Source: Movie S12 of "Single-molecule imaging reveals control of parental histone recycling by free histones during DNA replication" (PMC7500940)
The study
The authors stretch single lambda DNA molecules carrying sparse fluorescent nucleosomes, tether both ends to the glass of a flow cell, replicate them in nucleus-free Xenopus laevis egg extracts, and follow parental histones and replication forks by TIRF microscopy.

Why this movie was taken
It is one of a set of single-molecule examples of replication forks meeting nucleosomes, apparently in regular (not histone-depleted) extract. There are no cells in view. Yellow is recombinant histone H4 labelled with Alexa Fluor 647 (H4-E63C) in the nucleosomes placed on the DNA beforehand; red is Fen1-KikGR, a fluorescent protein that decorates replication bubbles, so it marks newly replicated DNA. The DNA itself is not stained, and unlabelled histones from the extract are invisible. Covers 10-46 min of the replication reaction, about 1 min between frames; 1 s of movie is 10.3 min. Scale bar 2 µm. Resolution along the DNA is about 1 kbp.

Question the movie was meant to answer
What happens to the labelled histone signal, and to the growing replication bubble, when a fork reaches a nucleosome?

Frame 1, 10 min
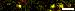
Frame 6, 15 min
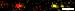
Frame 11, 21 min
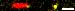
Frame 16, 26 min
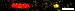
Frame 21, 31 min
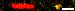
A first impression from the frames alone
The two H4 sites approach each other while both drift the same way, giving an internal ruler for histone travel. Seen: from 14 to 24 min the separation between the tip H4 and the large distant H4 falls by roughly 1.3 µm (about 5.3 to 3.9 µm, read by eye from the sheets), although the distant site itself moves outward. Whole-molecule drift cannot do this. Inference: either the labelled histones changed genomic position with the fork, or the unreplicated DNA between the two sites contracted by about a quarter. Contraction could come from unlabelled extract nucleosomes assembling there, or from lost tension. The shrinking separation discriminates better than displacement of either site alone. A contracting interval under shared tension would normally be accompanied by contraction of the template beyond the distant site too.

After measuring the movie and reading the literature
Two histone spots converge as a fork advances
In one DNA molecule a histone spot that moves with a replication fork closes on a distant histone spot by about a fifth in ten minutes, which the paper's own 'sliding' description already accounts for; whether shrinkage of the uncopied DNA also contributes could not be settled.

A replication fork in frog egg extract reaches a fluorescent histone, and the two then move on together. The first reader saw that this histone closes on a second, distant site although both move the same way, and proposed their distance as an internal ruler.

The tests that would decide what the ruler means could not be run: no movie carries a sequence-fixed mark, and the geminin control is reported as total intensity only. The mechanism is therefore untested.

What is seen, in one event in one molecule: the separation falls from about 5.3 to 4.1-4.3 µm between 14 and 24 min; the tip histone moves about 1.5 µm and the distant site about 0.4 µm outward. Uniform drift cannot do this. But the histone coincides with the fork tip in all ten frames, so any advancing fork shortens the interval. After the histone is lost, the tip keeps closing, at -0.58 against -0.76 px/min.

I looked for shortening in DNA without a fork. The third focus beyond the distant site first suggested a 12% contraction. This did not survive: the trend is not significant and vanishes in the rows furthest from the scale bar. Across six fork-free pairs in four movies, one (S8) shortens nominally, 25.2 to 22.9 px, p=0.008 uncorrected. Even there, red signal touches the histone in frame 3, so earlier fork contact is possible. One S10 and three S14 pairs are flat, over only 3-4 frames each. The data neither establish nor exclude a contribution from template contraction.

Travel with an active fork is the likelier account, about 75%. Tip speed converts to about 0.76 kb/min during sliding, ordinary beside 648±130 nt/min for the paper's slide-eviction forks, and the bubble grows at about the pace of two forks. This is inference and assumes constant bubble length per kilobase. Against it stand the outward motion of the distant site, which shows that some template is redistributed, and a hint of movement before the bubble appears (p=0.08).

The source paper shows this molecule in Fig. 4A as sliding followed by eviction, says pushing and piggybacking cannot be told apart, and describes dark nucleosomes limited by slack. The nearest other papers opened, PMC8056035 and PMC10041109, cover slack removal and DNA compaction in extract. What is left as new is one measured separation and an open caveat. The finding is real but ordinary: it restates sliding and does not, by itself, discriminate travel from contraction.

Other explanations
1. Template contraction alone, H4 fixed at its locus and the fork held there (about 15%).
For: in S8 (1 of 6 fork-free pairs) separation falls 25.2 to 22.9 px over frames 4-10 with the bubble still short of H4 (p=0.008, not corrected for 6 pairs); extract compacts DNA (PMC10041109).
Against: 5 of 6 fork-free pairs show no reliable shortening (short windows, low power); bubble growth needs two forks; shrinkage continues after H4 is lost. Weakness in S8: at frame 3 a red spot (half-maximum about 38-43 px) has its edge at H4 (36 px), so prior contact is possible; with the clearest gap, frames 4-7, the fall is only 1.5 px (p=0.17).
2. Centroid shift from loss or movement within the multi-nucleosome distant site (about 7%). For: the site is broad and flickers. Against: it moves outward, which lengthens the interval.
3. Drift, colour mixing or display artefact (about 3%). Against: two sites in one channel move by different amounts; same tracks in Fig. 4A.

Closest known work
- PMC7500940 (source, opened): nearest. Same molecule and same event, called sliding then eviction. Left over: the measured separation, and the unanswered question of a template-motion share.
- PMC8056035 (opened passages): review of this assay with the slide-ahead outcome; also says nucleosome formation in extract removes slack from doubly tethered DNA. Does not link slack to sliding.
- PMC10041109 (opened passages): DNA compaction in Xenopus extract by optical tweezers at 1.5 pN, within <30 s; no replication or nucleosome tracking.
- PMC7316503 (abstract only): loop extrusion in Xenopus extract, a possible contraction mechanism.

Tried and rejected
- S12 outer pair as proof of contraction: ratio 0.875 looked firm but fails a trend test and changes with rows used, 0.91-0.88 by group mean. Withdrawn.
- S8 drift of 'about 5 px with a clear gap': withdrawn. It included frame 3, where red reaches H4, and frames 8-10, where the gap narrows to about 3-5 px.
- S10 (1 pair) and S14 (3 pairs), fork-free: flat or slightly longer, p 0.29-1.0.
- Uniform contraction scaled from the outer pair: predicts 4.73 µm, observed 5.15 µm; weak, since the outer pair is unreliable.
- Third focus merging with the large site: no clear matching intensity gain.
- Red-tip step back at H4 loss: red minus green gives 31.6, 30.5, 29.8, 31.8, at most a pause.
- S7 as no-replication control: saturated.

